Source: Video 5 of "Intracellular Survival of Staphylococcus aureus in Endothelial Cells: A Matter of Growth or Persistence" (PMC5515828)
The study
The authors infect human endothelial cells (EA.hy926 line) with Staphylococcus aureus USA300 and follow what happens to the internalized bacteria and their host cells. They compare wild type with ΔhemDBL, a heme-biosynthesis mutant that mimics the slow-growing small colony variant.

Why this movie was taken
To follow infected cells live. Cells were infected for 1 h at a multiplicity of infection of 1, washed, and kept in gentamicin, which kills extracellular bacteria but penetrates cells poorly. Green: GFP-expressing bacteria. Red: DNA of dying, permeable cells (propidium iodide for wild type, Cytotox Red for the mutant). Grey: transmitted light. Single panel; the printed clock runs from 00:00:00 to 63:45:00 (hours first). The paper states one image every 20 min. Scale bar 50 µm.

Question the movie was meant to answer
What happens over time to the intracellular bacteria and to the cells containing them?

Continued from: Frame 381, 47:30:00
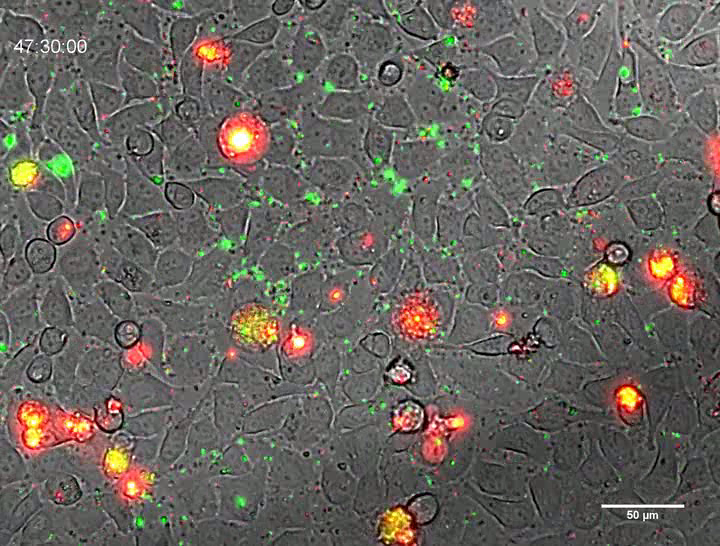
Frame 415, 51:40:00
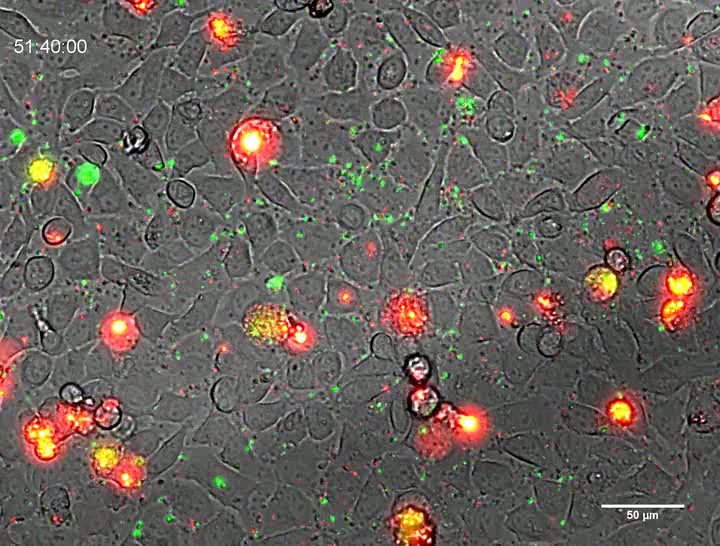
The upper-centre host now finishes dying: its dark remnant still largely excludes dye at 49 h 35 min, then stains strongly by 50 h to 50 h 25 min, roughly five to six hours after it shed its bacteria. Release and full membrane failure are therefore separable here. The earlier break-up may have been partial shedding that left a sealed host remnant, although degraded or hidden DNA could also delay staining.

The mid-left host behaves differently. Its GFP mass draws into a compact ball near 15 µm by about 49 h 35 min, yet the cell around it keeps its spread, angular margins and excludes dye at 51 h 40 min. These bacteria are therefore held together, perhaps in one large vacuole, without collapsing the host's adhesion or cytoskeleton.

The freed bacteria become sparser between spread cells, and no clump starts an overgrowth, fitting gentamicin killing, detachment or quiet uptake.

Cells without obvious overgrowth also die. At left, a rounded cell stains by 48 h 20 min; right of centre, a condensed body stains strongly by 51 h 40 min; and at upper left another shrinks and blebs while excluding dye, resembling apoptosis.

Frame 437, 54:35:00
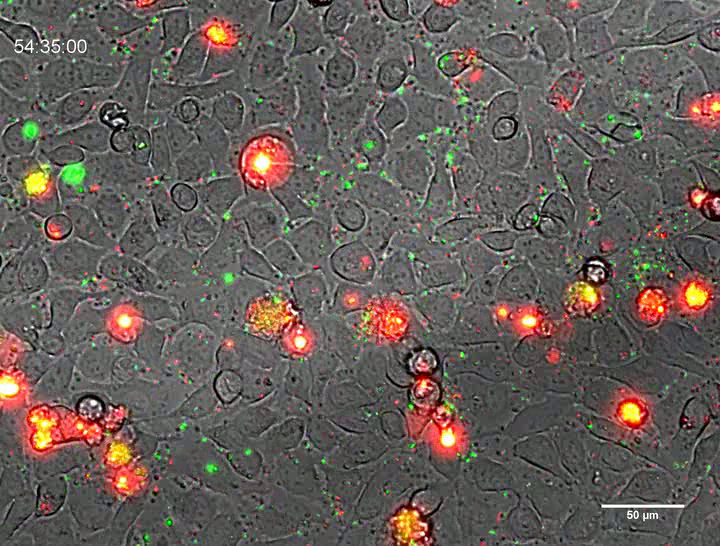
An endothelial cell right of centre, without visible bacterial overgrowth, now loses its membrane barrier abruptly. Rounded and dye-negative through 52 h 55 min, it stains intensely by 53 h 20 min, fitting late apoptosis or swelling necrosis; toxin or a small hidden bacterial load could have started it. By 54 h 35 min only a small, weak dye-positive body remains. Detachment of the corpse probably explains so fast a loss, although nuclear breakdown releasing DNA is possible.

The upper-centre host's remnant also breaks up: its dye weakens after 52 h 30 min and is later reduced to scattered fragments, suggesting DNA dispersal or degradation, perhaps helped by moving neighbours.

The mid-left host stays spread and excludes dye around a GFP ball that holds near 15 µm, so its bacteria are dormant or restrained and have harmed it little. The focus that began fading in a spread cell after 24 h has meanwhile fallen to under a tenth of its peak GFP, which fits killing; the steady mid-left mass argues against simple bleaching. The blebbed upper-left cell remains dye-negative, consistent with slow apoptosis. Freed GFP specks start no clear new overgrowth.

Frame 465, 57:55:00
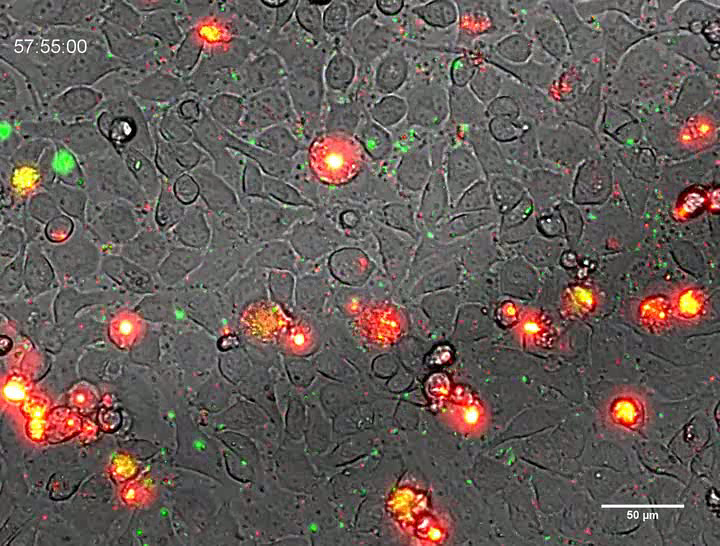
Apoptosis-like death continues in endothelial cells without visible bacterial overgrowth. The rounded, dye-negative cell above a bacteria-filled corpse at right starts to bleb by 57 h 05 min and is in several small bodies by 57 h 55 min. These exclude dye, so its membrane probably sealed around the fragments, as in apoptosis. A condensed body also appears left of centre by 56 h 15 min. The blebbed upper-left cell swells irregularly and then recompacts, still unstained, which fits continued cortical contraction. At lower left, a rounded, refractile cell instead swells and turns pale by 56 h 40 min, then shows dye in its nucleus by 57 h 30 min, the order expected of swelling necrosis.

The mid-left host remains spread and dye-negative, with its GFP ball still near 15 µm, so its bacteria remain restrained. Freed GFP specks thin further at right, and none starts an overgrowth. In a granular mass near the centre, the GFP fringe fades and dye dominates, consistent with bacteria losing integrity. The large swollen dye-positive corpse moves about 40 µm intact, probably carried by living neighbours.

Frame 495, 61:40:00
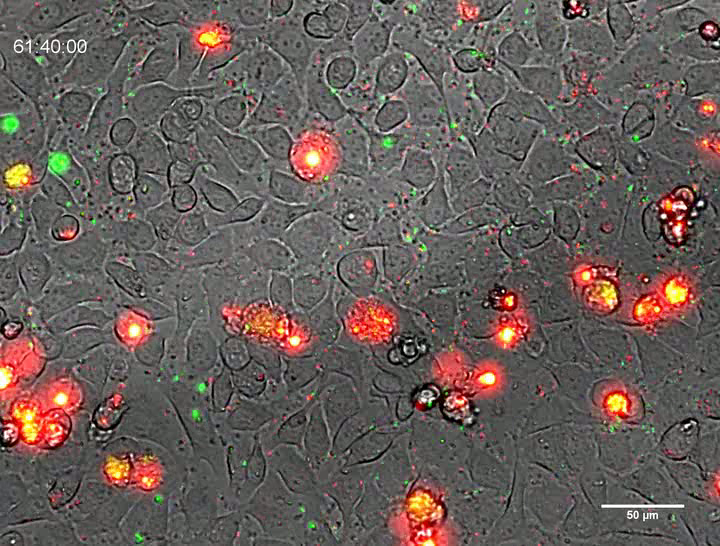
Apoptosis-like endothelial cells now follow different courses. Above the bacteria-filled corpse at right, the cell that fragmented by 57 h 55 min stays unstained through 59 h 10 min, then gains dye by about 60 h and a bright focus by 60 h 50 min. This fits secondary necrosis: uncleared apoptotic fragments run out of energy and their membranes fail. The condensed body left of centre also stains gradually before meeting the granular mass. Right of centre, another cell becomes a cluster of unstained blebs between 60 h 50 min and 61 h 40 min, so its membrane probably remains sealed.

The long-blebbing upper-left cell keeps changing shape until about 60 h 25 min, then loses its dense, refractile form and by 61 h 40 min is a granular, unstained oval. Its edge does not spread over the substrate, so cytoplasm diluted by swelling explains the lost contrast better than recovery, although the membrane still holds.

The mid-left host is still spread and dye-negative around its unchanged GFP ball. Freed bacteria start no visible overgrowth.

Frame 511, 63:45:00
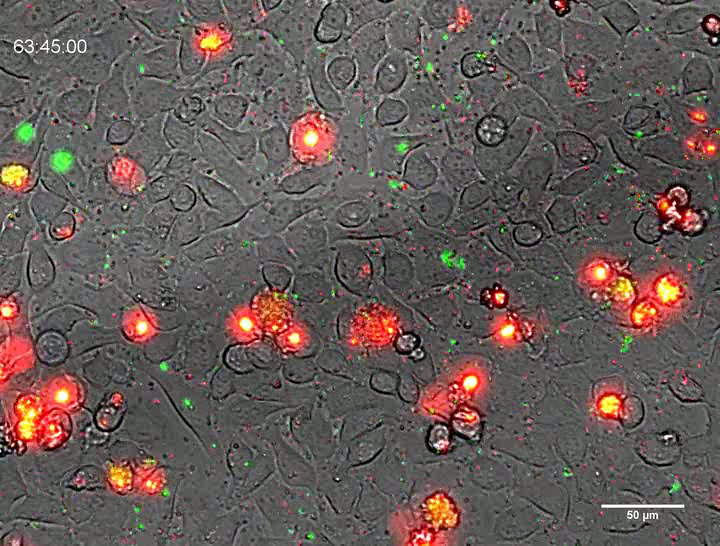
Endothelial cells without visible bacterial overgrowth are still dying as the film ends. The long-blebbing upper-left cell, now close to the mid-left hosts, swells from its oval into a grainy, unstained ball about 20 µm wide by 62 h 05 min, stains weakly at 63 h 20 min and broadly by 63 h 45 min. After some twelve hours of blebbing, its membrane fails, as when uncleared apoptosis runs into secondary necrosis; toxin damage or energy failure could be behind it. Two other cells also become rounded and unstained, at far left and upper right; they could be dying this way or entering mitosis. The blebbed cell right of centre condenses into small unstained bodies, supporting apoptosis.

Loose GFP clumps up to about 15 µm across appear at right by 62 h 30 min and 62 h 55 min. Division cannot build them within 25 min, so freed bacteria probably drifted or settled there.

The mid-left host ends the film spread and dye-negative, its GFP ball unchanged near 15 µm. Overall, the bacteria are cleared, linger or kill host by host, while most of the monolayer survives.

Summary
*Staphylococcus aureus* sheltered inside endothelial cells is held, cleared, or overgrows and kills its host. Gentamicin restrains bacteria outside, so infection proceeds largely host by host. At 0 h, GFP foci lie over a mostly spread, dye-negative monolayer. By 4 h 10 min the central cell's bacteria expand and it rounds; other loaded cells become permeable by about 7 h. Growth then stalls, probably because gentamicin enters and host nutrition ends. Further overgrowths follow from about 14 h and 26 h, so containment fails asynchronously. Dye gradually replaces GFP in old masses, fitting loss of bacterial integrity. At about 44 h, two overfilled, dye-negative hosts shed bacteria over their neighbours; these thin out without visibly starting new overgrowths. One 12 µm focus fades to a few percent of its peak GFP inside a living cell after 24 h, and a mid-left host carries a steady 15 µm mass, spread and dye-negative, from about 39 h to the end. Cells without visible overgrowth also die, some blebbing like apoptosis, others swelling, yet most of the monolayer survives.

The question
The movie largely answers it. Heavily loaded cells typically follow bacterial expansion, rounding, then dye entry: the bottom-centre host is GFP-filled and largely dye-negative at 17 h 30 min, and strongly stained by 32 h 55 min. Rounding precedes dye by about 1 to 6 h in most hosts that can be timed, while the left-of-centre host stays dye-negative for 13 h and then ruptures. Most small foci do not visibly expand, and released bacteria become sparse between 47 h 30 min and 63 h 45 min. The same cells appear in the study's wild-type movie, so the strain is very probably wild type. The film cannot show whether persisting GFP marks viable bacteria, and fading may partly reflect loss of GFP rather than death. Without a matched uninfected or mutant control, the infection's share of deaths cannot be settled.

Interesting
1. Late overgrowth: in the left-of-centre host, one 2–4 µm focus sits in the same cell from 0 h, starts growing at about 23 h and doubles in GFP roughly every two hours. Delayed failure of containment is therefore well supported here; re-uptake remains possible elsewhere, since at upper right clumps from a corpse fragment come to lie on or in a neighbour at about 21 h. Use a vacuole-rupture reporter, and add lysostaphin to remove released survivors.

2. Bacterial load, host collapse, release and membrane failure can separate. The upper-centre host sheds GFP by 45 h 25 min but stains only at about 50 h; the mid-left host keeps a large load without rounding or staining. Low toxin output, a tight vacuole or partial shedding might explain these. Moderately sure; hidden or degraded DNA could delay stain. Combine a host cytosolic marker with toxin-promoter reporters and toxin mutants.

3. Cells without visible overgrowth die: one blebs at 57 h 05 min and stains by about 60 h; another blebs for some twelve hours, swells, and stains at 63 h 20 min to 63 h 45 min. Toxin, hidden bacteria or culture stress could cause this. The deaths are clear, the link to infection weak. Compare uninfected wells using caspase reporters and confocal imaging.

